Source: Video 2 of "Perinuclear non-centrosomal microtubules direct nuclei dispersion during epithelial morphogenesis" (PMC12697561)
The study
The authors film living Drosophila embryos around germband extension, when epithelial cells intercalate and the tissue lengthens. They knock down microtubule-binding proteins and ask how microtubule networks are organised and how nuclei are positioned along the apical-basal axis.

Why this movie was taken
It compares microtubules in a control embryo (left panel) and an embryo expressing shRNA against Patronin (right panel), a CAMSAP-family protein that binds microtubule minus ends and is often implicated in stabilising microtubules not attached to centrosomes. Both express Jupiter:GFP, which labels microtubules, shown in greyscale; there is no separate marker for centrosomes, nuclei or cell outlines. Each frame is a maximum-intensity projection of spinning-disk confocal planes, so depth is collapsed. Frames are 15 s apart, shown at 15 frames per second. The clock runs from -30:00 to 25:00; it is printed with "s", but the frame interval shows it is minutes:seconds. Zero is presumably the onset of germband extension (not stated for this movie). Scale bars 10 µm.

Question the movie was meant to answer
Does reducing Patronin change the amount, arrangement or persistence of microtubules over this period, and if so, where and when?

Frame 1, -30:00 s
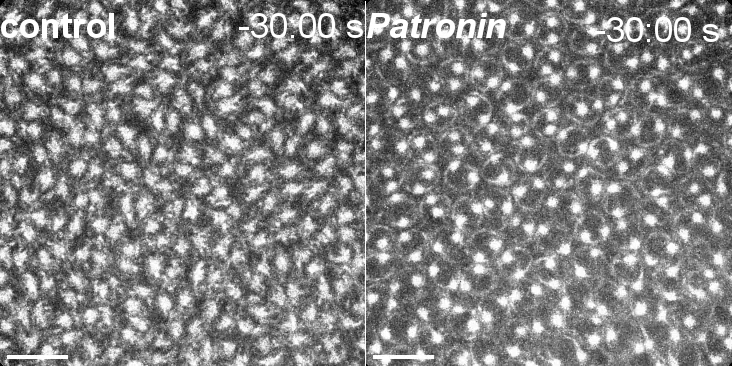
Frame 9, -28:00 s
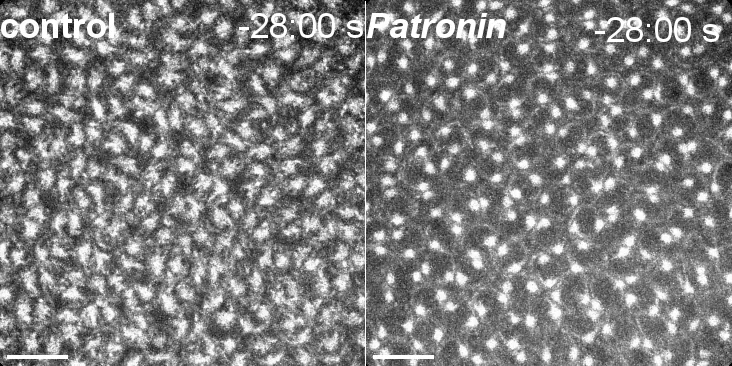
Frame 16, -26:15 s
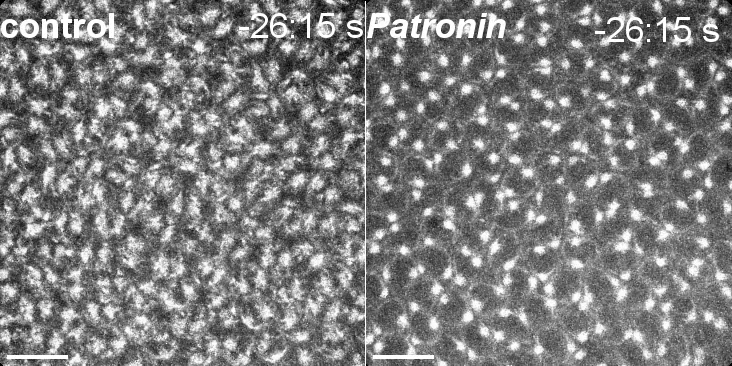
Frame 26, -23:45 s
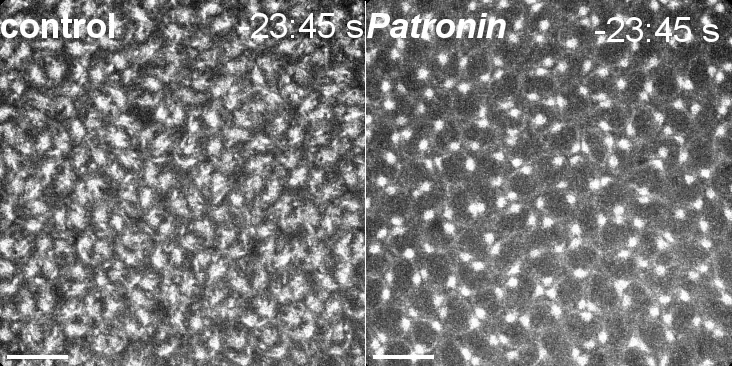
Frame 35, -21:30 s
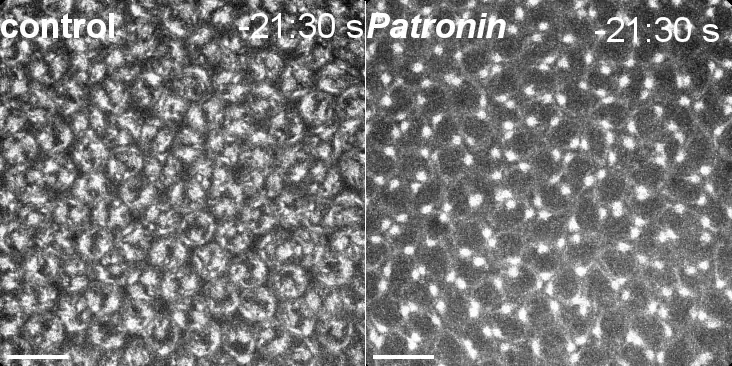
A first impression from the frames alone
Patronin may be needed for centrosomes to give up their microtubules, not only to protect minus ends elsewhere. Seen: bright control clusters largely dissolve by -15:45 while the network elsewhere stays dense, whereas knockdown foci remain prominent through 25:00. Simple loss of protection after release predicts few free microtubules, but it does not by itself predict that asters persist. Inference: non-centrosomal sites may normally compete with centrosomes for tubulin or nucleators, or Patronin may help detach microtubules or switch off the centrosome. Without it, centrosomes would remain the default organiser.

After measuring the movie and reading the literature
Patronin-depleted cells keep bright centrosomal microtubule clusters
In one filmed fly embryo with reduced Patronin, microtubules stayed gathered in bright balls at the presumed centrosomes while those of the control embryo became inconspicuous; the source paper already measures and discusses this, and no test available shows that Patronin itself makes centrosomes let go.

What cannot be settled comes first. The movie holds one Patronin-depleted embryo and one control, with no centrosome marker. I found no plot by genotype before extension begins, and no comet or photoconversion data.

Fly epithelial cells normally move from centrosomal microtubules to arrays around the nucleus and at the cortex. The first reader saw control clusters dissolve by -15:45 while depleted ones persisted, and proposed that Patronin makes centrosomes give up microtubules.

The contrast is there. From -29 to -15:45 the mean signal per bright object falls 58% in the control and 4% in the knockdown. Two details need narrowing. Knockdown foci do shrink, mostly later. Control foci become inconspicuous but survive: they are visible late and in single-level images at 0 and 20 minutes, one with a centrosome marker.

Could the dense control network simply hide foci? Partly. A global measure scarcely notices inserted foci before onset. Locally, 111 of 128 foci inserted at 76% height gave a peak, but only 62 of 128 at half height. Masking contributes, yet is unlikely to be everything.

The effect is not special to Patronin: foci also persist in the one CLASP movie. The controls in Videos 1 to 3 are the same embryo.

The paper already reports it, in three embryos per genotype: centrosomal microtubules 32% and 40% above control at 0 and 20 minutes, gamma-tubulin 1.6- and 2.5-fold higher, and a Discussion proposing competition between the two networks. Patronin loss was also known to shift fly histoblasts to centrosomal organisation.

Evidence for active release is thin. Centrosomal turnover is unchanged without Patronin, although this could miss slow release. From 0 to 20 minutes the published ratios imply a 31% decline against 35% in control (my calculation). Where centrosomes gain Patronin, in CLASP or gamma-tubulin knockdown, they carry more microtubules, and removing Patronin as well lowers them in the latter. Against my reading stand the nearly flat knockdown foci before onset and the greater retention of gamma-tubulin (by eye). Both fit a centrosome that shuts down late.

My best reading, at about 60%, is a shifted balance: unstable free microtubules and gamma-tubulin-rich centrosomes. That is inference; the cause is untested. The decisive experiment is gamma-tubulin, Centrosomin and EB1 comets per marked centrosome from -30 to 0 minutes in several embryos of each genotype. As a finding, it is real and already in print.

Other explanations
(1) Patronin detaches or releases centrosomal microtubules: ~12%. FOR: the pre-onset difference; Patronin near centrosomes and a hand-off suggested by the authors. AGAINST: centrosomal FRAP half-time and immobile fraction unchanged (11 regions, 11 embryos per genotype; Fig. S2D), though FRAP could miss slow release; in CLASP and gamma-tubulin knockdowns centrosomal Patronin is higher and so are centrosomal microtubules, and Patronin co-depletion lowers the latter by ~30% (Fig. S4E). But those are other genetic states and do not test normal release. 
(2) Patronin directly helps switch off the centrosome: ~13%. FOR: gamma-tubulin 1.6 -> 2.5-fold, knockdown foci flat before onset. AGAINST: gamma-tubulin still falls; competition predicts the same; no direct test. 
(3) Masking, depth or display scaling as the main cause: ~10%. FOR: about half of half-height foci are hidden; skewness insensitive before onset. AGAINST: 111/128 foci recovered at 76% height; centrosome-level increase in 3 embryos; Methods say comparisons were leveled identically. 
(4) Staging or embryo-to-embryo difference: ~5%; n=1 pair, clocks cannot be checked. 
(5) Bleaching or repeated frames: not supported; medians 121 -> 124 and 119 -> 100.

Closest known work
Nearest: PMC12697561 (source, opened): same observation, gamma-tubulin and FRAP tests and the competition idea. Nearest other: PMC8335404 (opened in passages): Patronin loss in Drosophila abdominal histoblasts gives a switch from non-centrosomal to centrosomal organisation; differs in tissue, and normal interphase histoblasts have no active centrosome. PMC8253823 (opened in passages): in salivary placodes Katanin releases and Patronin captures; Patronin is placed after release. PMC4608005 (opened in passages): Patronin and gamma-tubulin act in parallel in worm skin. PMC6684319 (abstract opening only): centrosome inactivation by PCM removal in C. elegans. LEFT AS NEW: only the pre-onset contrast (-58% versus -4% in one embryo each), unreplicated.

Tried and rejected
Fine-scale spot counts rise in control (482 to 623 by frame 50) because they count network puncta; not used. Radial profiles of the 80 brightest peaks are selection-biased and near saturation. Skewness alone was rejected as a masking readout after local recovery disagreed with it. My earlier statement that insertion barely changed the measure holds only for skewness before onset and is narrowed. Videos 1-3 rejected as independent controls. Absolute brightness between panels not compared, gain unknown. Ten searches used or nearly used found no closer match in openly licensed papers; this is not proof of absence.

